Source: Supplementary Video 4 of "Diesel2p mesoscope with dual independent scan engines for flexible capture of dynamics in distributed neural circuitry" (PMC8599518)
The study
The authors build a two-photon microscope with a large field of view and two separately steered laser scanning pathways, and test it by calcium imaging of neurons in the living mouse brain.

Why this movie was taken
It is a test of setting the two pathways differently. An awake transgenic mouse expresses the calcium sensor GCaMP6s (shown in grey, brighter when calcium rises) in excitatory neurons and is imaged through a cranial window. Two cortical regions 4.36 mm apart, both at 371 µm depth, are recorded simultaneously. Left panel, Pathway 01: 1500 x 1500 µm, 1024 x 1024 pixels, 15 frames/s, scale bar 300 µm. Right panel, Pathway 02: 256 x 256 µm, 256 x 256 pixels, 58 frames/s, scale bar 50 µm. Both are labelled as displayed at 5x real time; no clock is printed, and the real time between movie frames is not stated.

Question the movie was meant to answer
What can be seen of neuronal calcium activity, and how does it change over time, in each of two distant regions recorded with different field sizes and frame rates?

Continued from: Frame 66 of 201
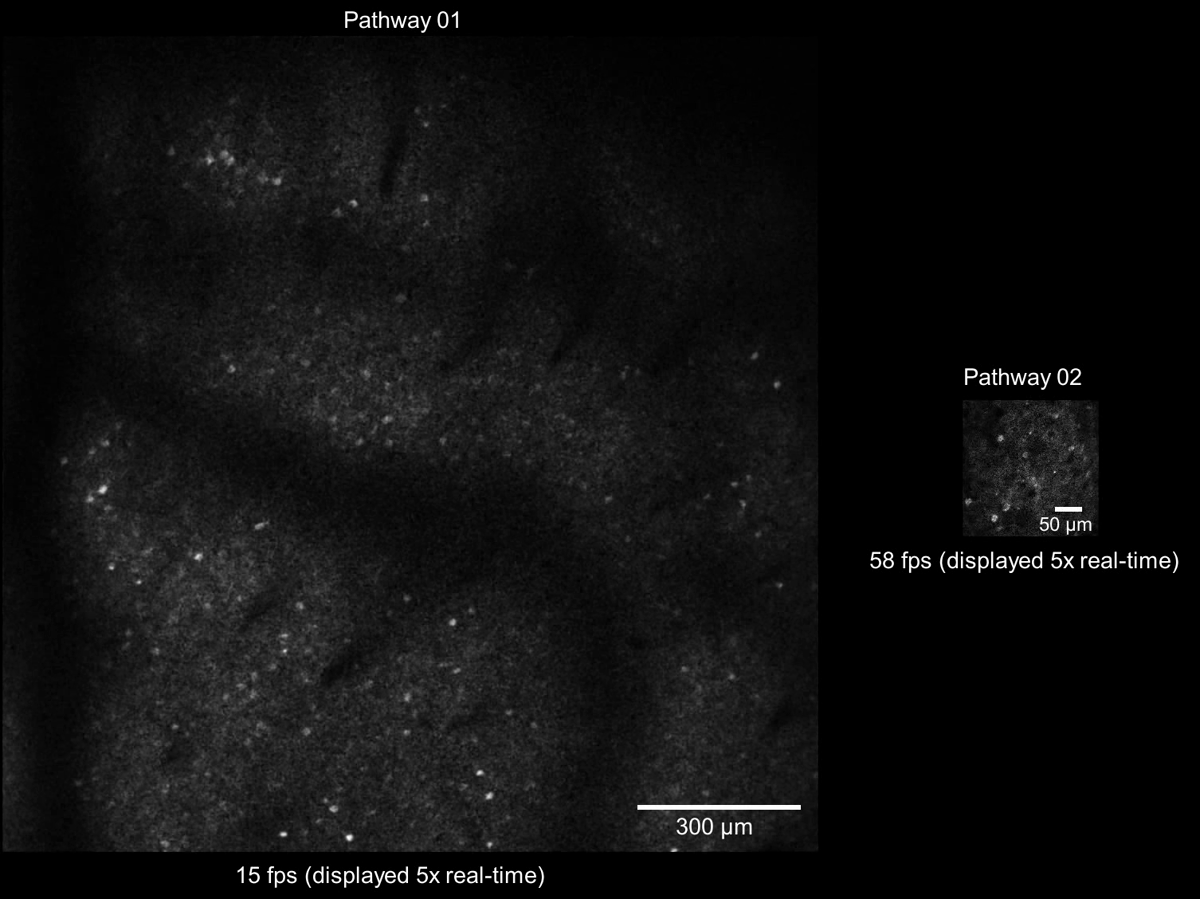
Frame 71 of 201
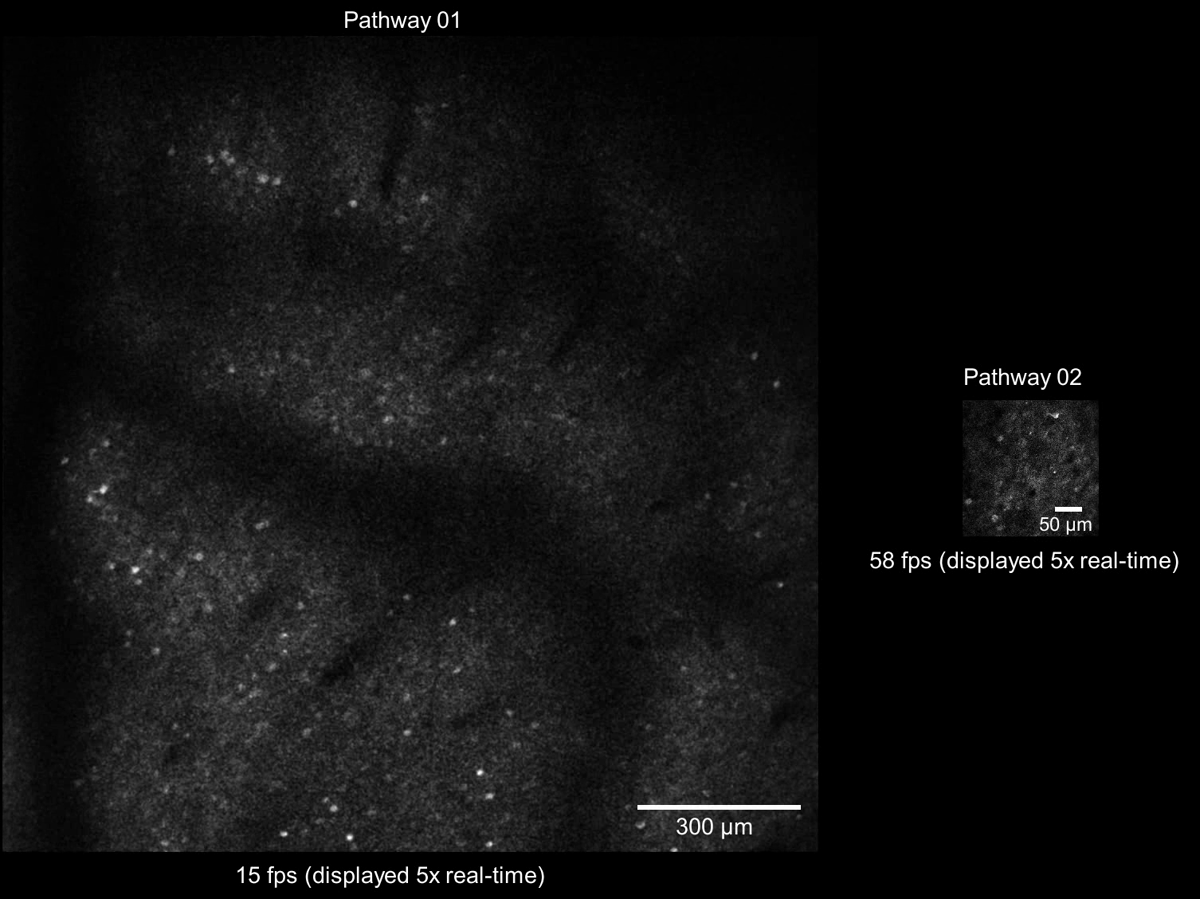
The large region's neuropil now recovers in every part, by 6% near the upper edge and up to 16% on the far side, while the small region's newly raised background holds. In the small region, the somata that rose together fade over a few frames, as expected when spiking slackens and calcium is cleared, but the neuropil peaks and stays above its level at the start of the interval. Then a compact, slightly elongated spot about 110 µm from one of those somata flares at the end. It is probably a soma with part of its dendrite, or two touching cells, bursting without a further rise in local neuropil.

In the large region, excitatory neurons still differ individually. One below the broad vessel shadow begins to brighten midway and climbs over successive frames, so its bursts are probably adding calcium faster than it is extruded. Near the upper edge, the touching pair keeps fading, while a soma about 80 µm away along the same row gains signal.

The large region's recovery follows the small region's by a few frames, which the offset between panels alone could produce. A shared background change with separate single-cell bursts fits better than fully independent patches.

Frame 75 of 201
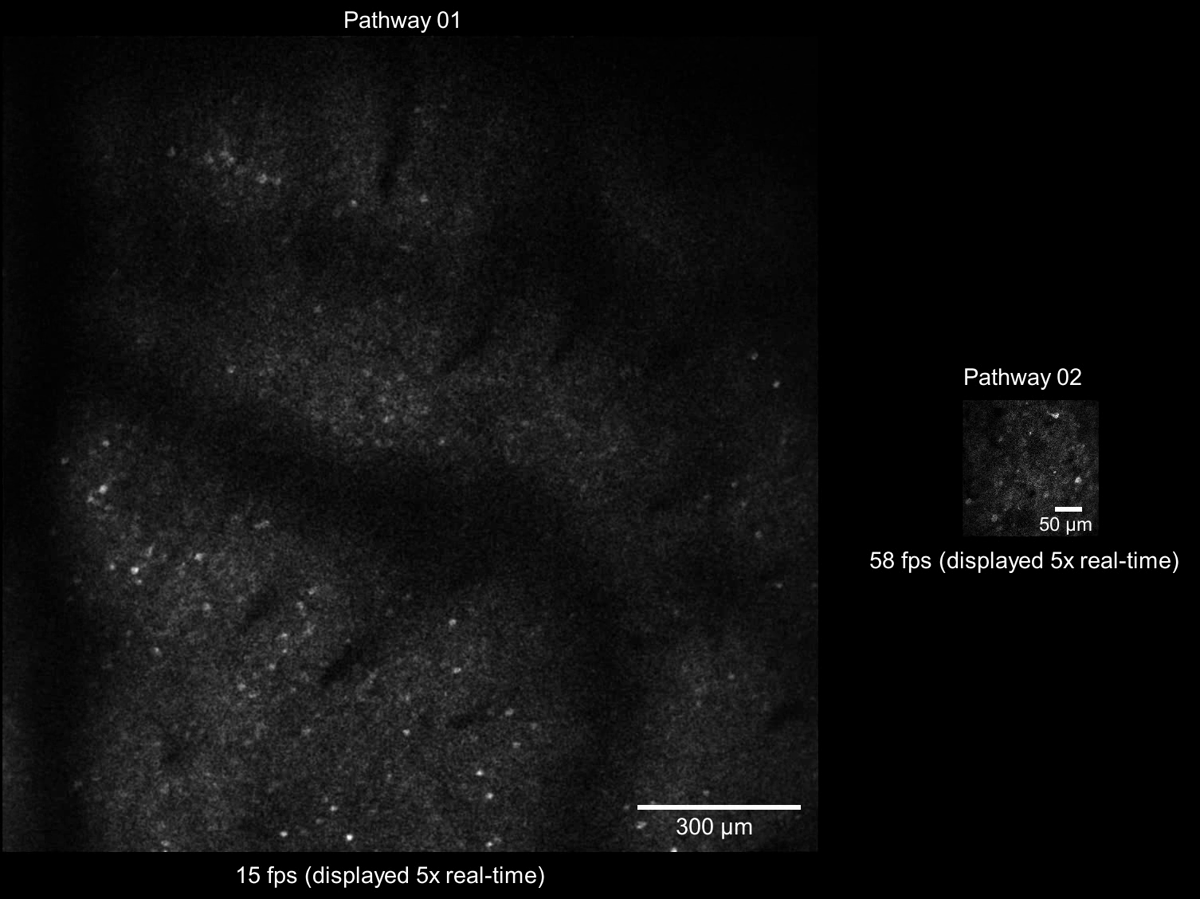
A second neuron in the small region joins the one that had just flared, while the network around both quiets. A soma about 130 µm from the elongated spot brightens abruptly midway through the interval and stays bright to the end, fitting a spike burst followed by further firing or slow GCaMP6s decay. The elongated spot remains bright throughout, so the two signals overlap instead of replacing each other. Meanwhile the neuropil dims, suggesting that these cells are active without broad local recruitment.

In the large region, the row near the upper edge fades, including the soma that had recently gained signal, as does one very bright lower cell, probably as firing slackens and calcium is extruded. A few closely spaced cells below the vessel shadow gain modest signal. The large region's neuropil also dims, by 7-14% across all its parts, so both backgrounds fall again after both had risen. A shared fall in input or arousal is becoming more likely, although a focal shift could add to it, and the new burst has no clear counterpart across the two patches.

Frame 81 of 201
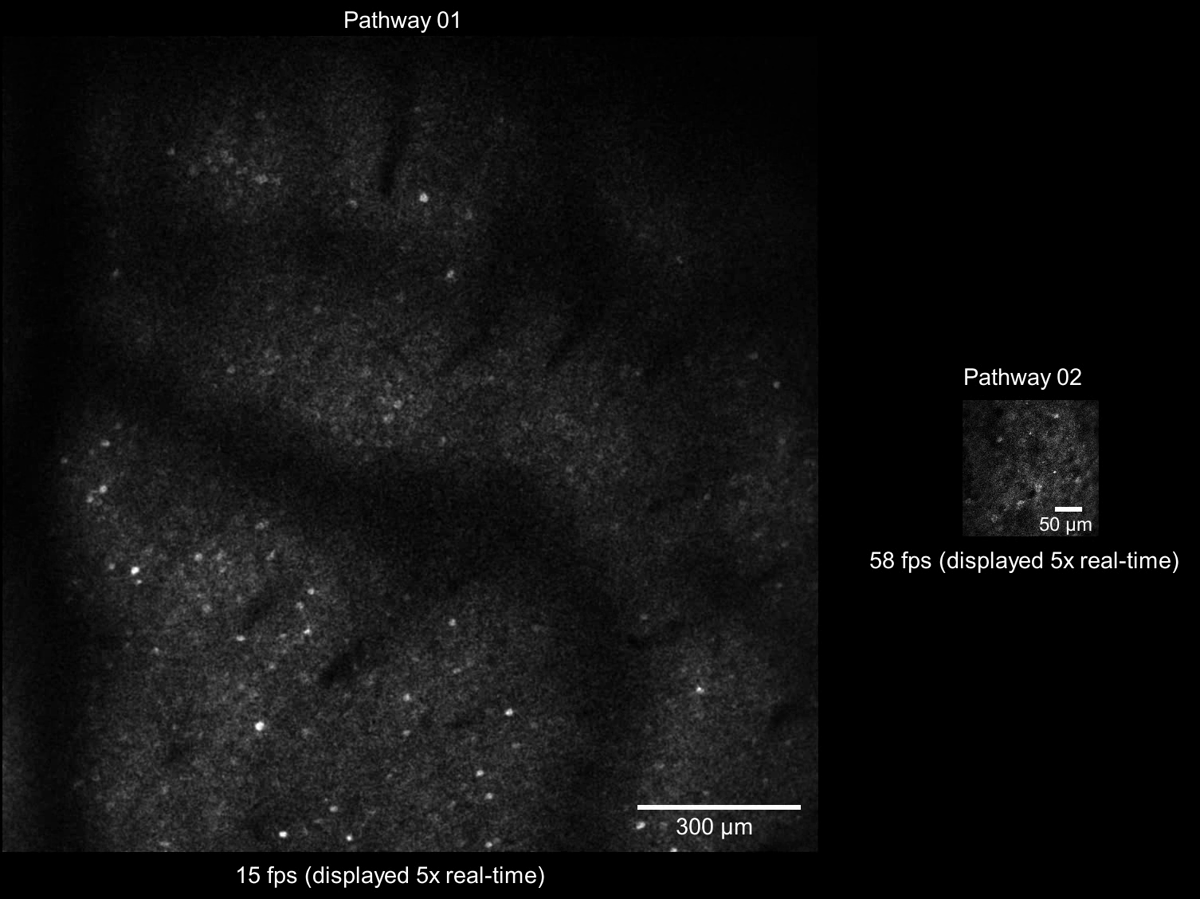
Excitatory neurons scattered across the large region start firing one after another as its neuropil recovers, by 6-8% in most parts and about 20% on the far side. Two somata about 150 µm apart above the broad vessel shadow brighten over the middle of the interval, as does one in the far-side patch, which then stays bright; two lower cells that were already active climb further. Only near the end does a cell below the shadow, roughly 800 µm from the far-side one, flare steeply to become one of the brightest somata, probably from an intense burst. These staggered onsets argue against one sharp volley, though the neuropil shows that activity rises generally. Meanwhile a bright lower cell and the upper-edge row fade, fitting calcium clearance.

In the small region, the elongated spot and the soma that joined it decline. As they do, two somata about 45 µm apart, either side of a dark gap, light up together, and the neuropil jumps by nearly half within two frames before easing back. This looks like a brief recruitment of the local network. It is already fading when the strongest new large-region transient appears, but the backgrounds of both patches rise, so a shared input remains possible.

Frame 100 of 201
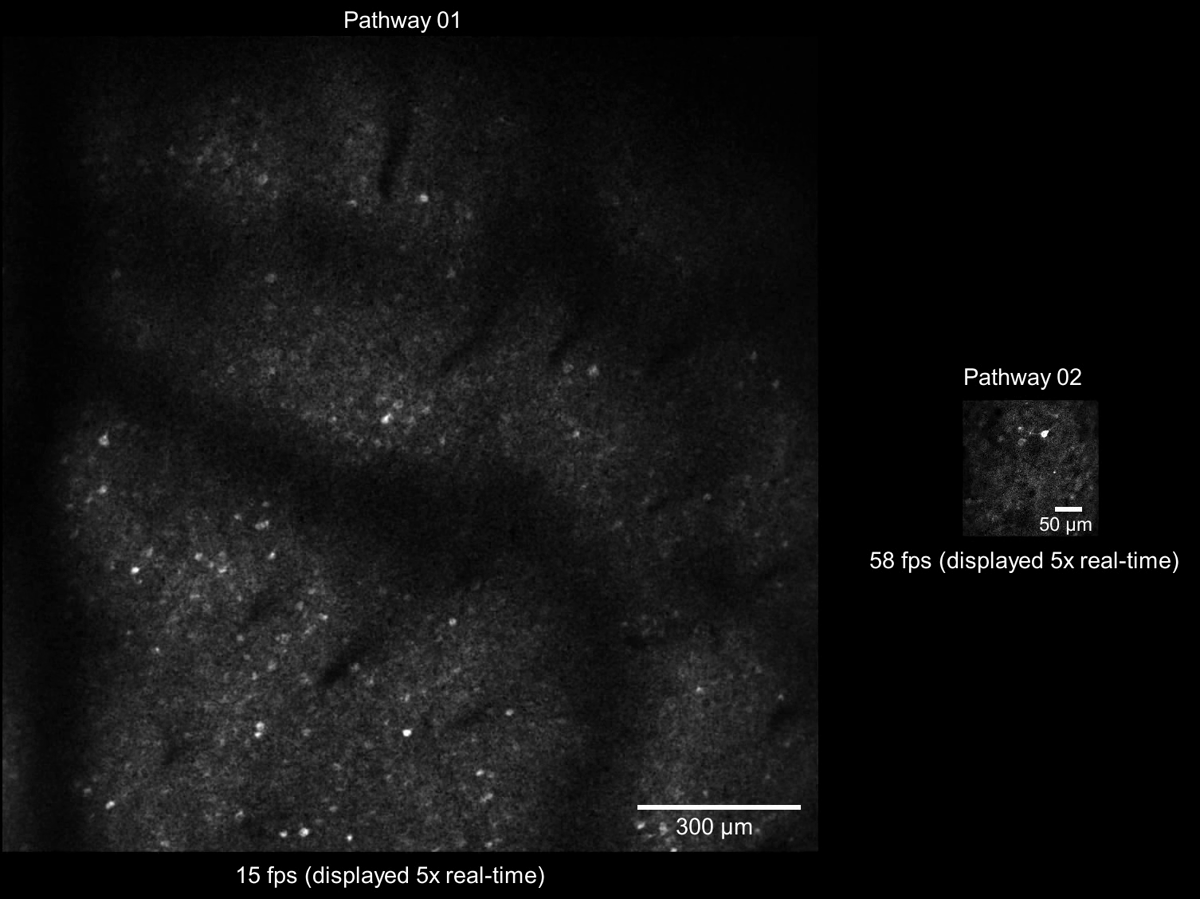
Firing in the large region moves to new excitatory neurons near cells that are fading. The intensely bright soma below the broad vessel shadow dims over this interval, while a neighbour about 18 µm away lights up early, so the two transients overlap. About 270 µm from them, another soma brightens midway and stays very bright, probably through continued bursting plus slow GCaMP6s decay. Above the shadow, two somata about 45 µm apart rise one after the other, and a separate neuron flares only at the end. These staggered onsets fit cell-specific inputs better than one regional volley.

In the small region, a soma flares briefly first, then two probable somata about 45 µm apart brighten midway. One dips and then climbs strongly over about four frames, starting as the neuropil swells by a quarter; it stays bright when the neuropil eases. Thin bright processes appear beside it during the climb. They are probably its dendrites filling with calcium as spikes spread back into them, though passing fibres remain possible. Its climb overlaps the large region's late flare, but the offset between the panels leaves their true order uncertain, giving little evidence of a shared trigger.

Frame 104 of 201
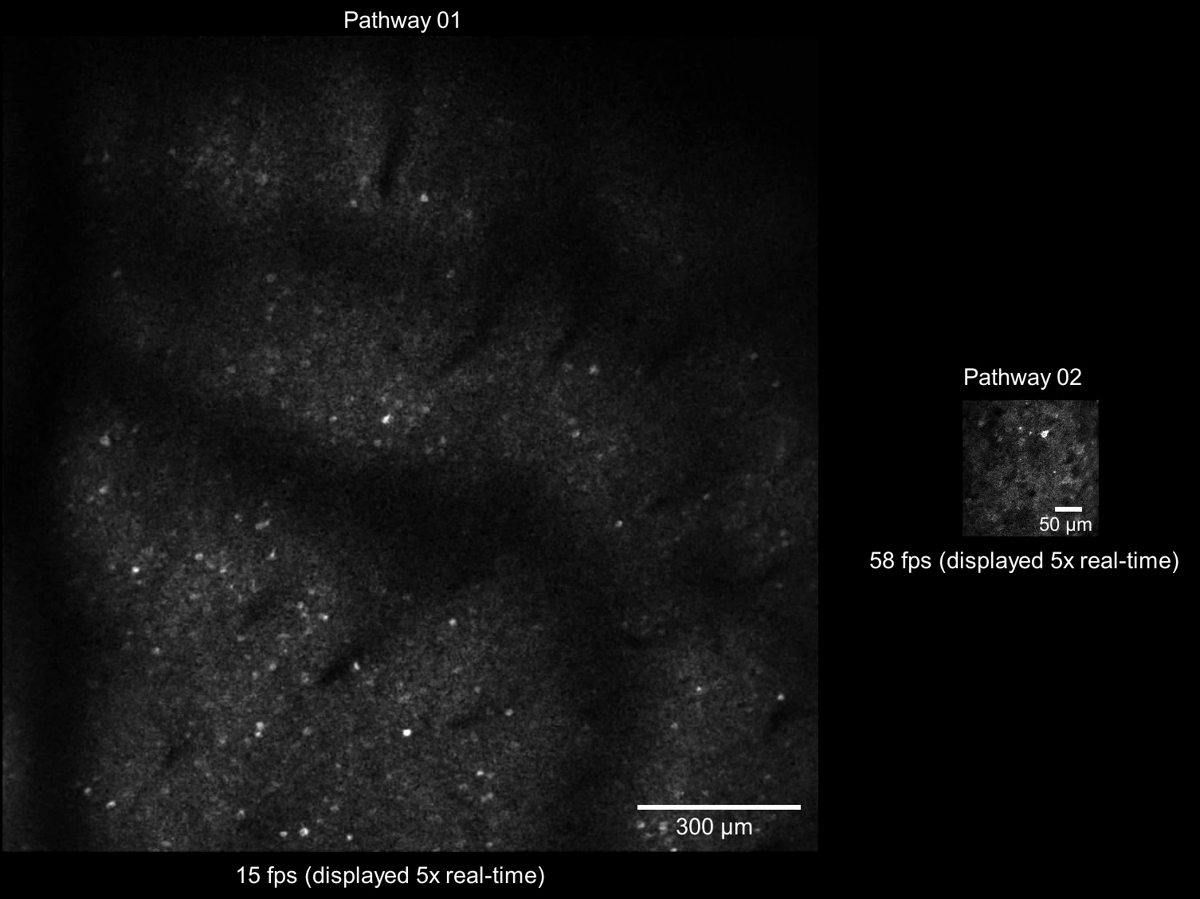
Scattered neurons in the large region fire nearly together while its background quiets, and local activity spreads in the small region. In the small region, the strongly active soma stays bright and a fine process beside it remains visible, fitting continued spiking with slow GCaMP6s decay. From midway, the surrounding neuropil brightens by about a fifth and faint somata emerge around the dark gaps. More axons, dendrites and cells are probably taking on calcium, so this neuron's long transient now coincides with wider local recruitment, although a slight focal shift could add to the effect.

In the large region, the neuropil dims by 3-9%, yet at least five neurons start transients within about two frames of each other. The strongest lies beside a dark streak below the broad shadow; two are on the far side about 205 µm apart, one is near the end of the shadow, and another is more than a millimetre from the far-side cells. Such spacing suggests a common input reaching a few cells, although five onsets may still coincide by chance. The two backgrounds move oppositely here, but only for about as long as the panels' likely offset, so this is weak evidence of separate drive.

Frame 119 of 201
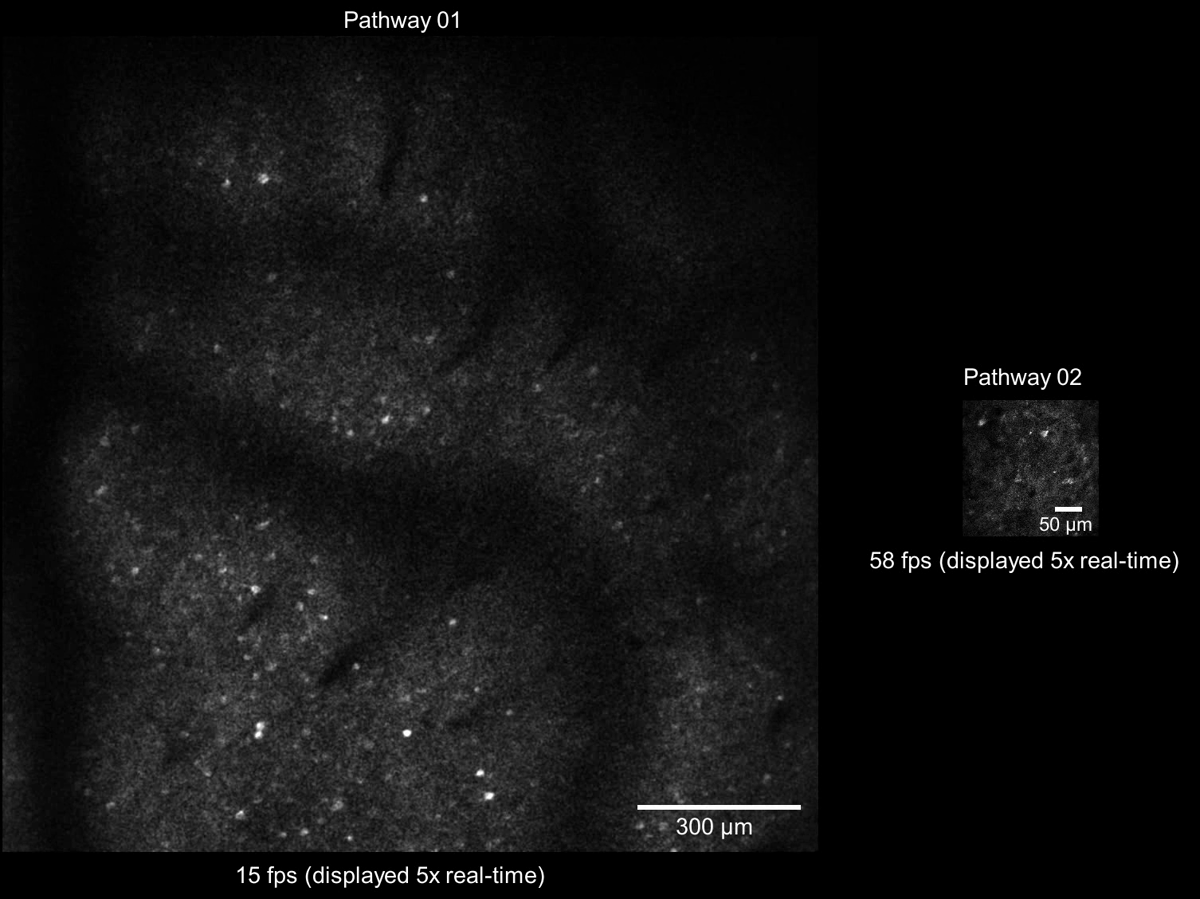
The small region's wider recruitment collapses early, then its network recovers and firing passes to other neurons. The neuropil and strongly active soma dim together within a few frames, fitting a brief volley followed by calcium clearance, and the fine process beside the soma fades too. The soma then partly recovers, probably through renewed bursts, before weakening again. Near the end, a probable soma about 120 µm away brightens, a smaller elongated spot also rises, and the neuropil swells with them.

In the large region, excitatory neurons switch on in local groups at different times. A soma in the upper-edge row climbs from midway, joined almost at once by one about 70 µm away. Below the vessel shadow, a touching pair strengthens, one cell before the other, and stays bright. At the end two somata about 45 µm apart flare together, as they had both risen together once before, and a third below the shadow joins them; shared input is a likely reason. The two far-side transients fade meanwhile. The neuropil climbs by 6-15% around these late flares. Somata and neuropil thus rise late in both patches, which supports a shared modulation, though the offset between panels prevents matching individual cells.

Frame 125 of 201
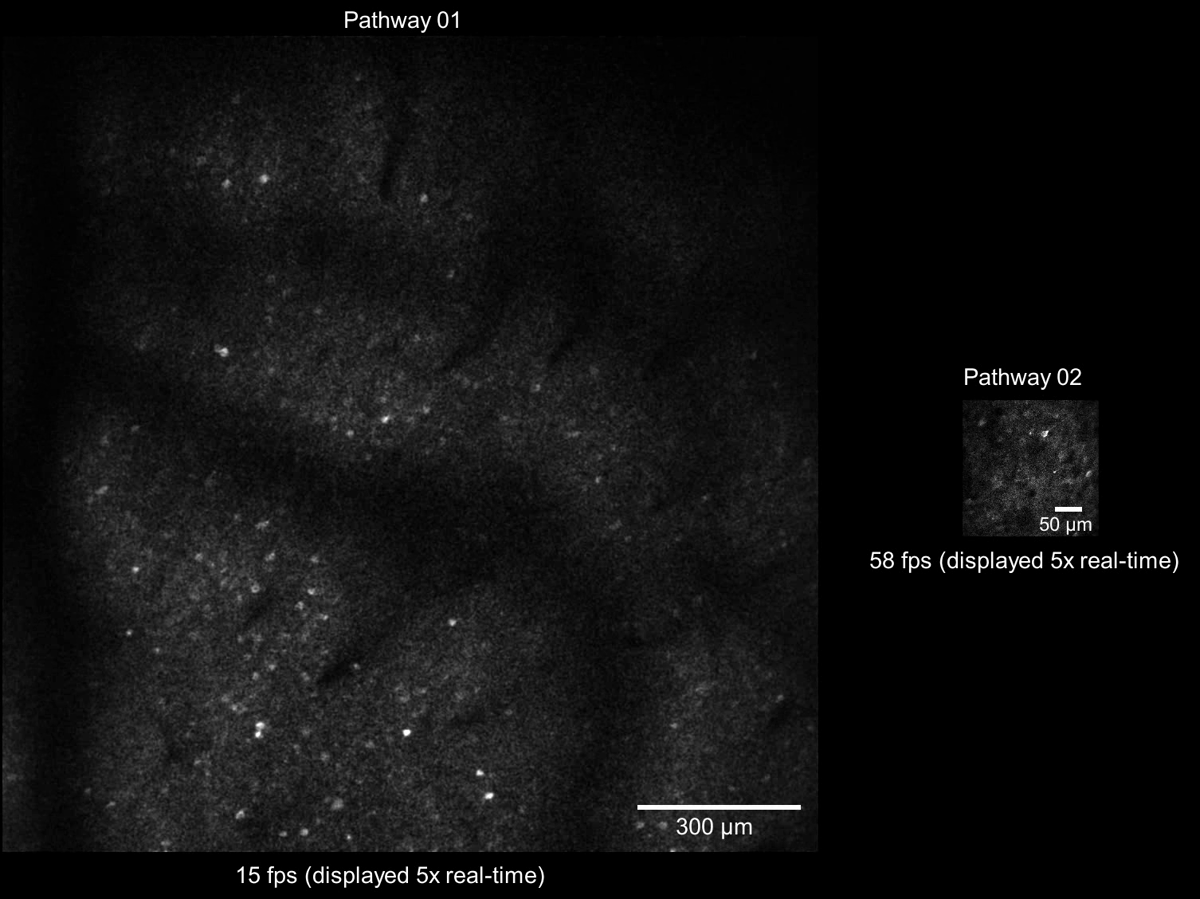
The small region's late burst is brief, and its network then re-engages around the previously active neuron. The soma about 120 µm away and the smaller elongated spot fade over the interval, probably as spiking slackens and calcium is cleared. The long-active soma weakens, then brightens at the end as the neuropil rises around the dark gaps. Pairing this cell with a neuropil rise once more suggests it often joins local volleys, though a slight focal shift could brighten both.

In the large region the neuropil falls by 6-14%, and excitatory neurons again switch individually. A soma below the broad vessel shadow, beside a short dark streak, gradually loses over a third of its extra signal. From midway, one near the left margin brightens modestly, and another above the shadow, about 550 µm from it, rises steeply and stays bright, fitting a strong burst. These cells start firing while the background around them declines, so cell-specific input is the better explanation for them. The small region's late rise has no match in the large region on screen, but the interval is too short, given the panels' likely offset, to say that the patches differ.

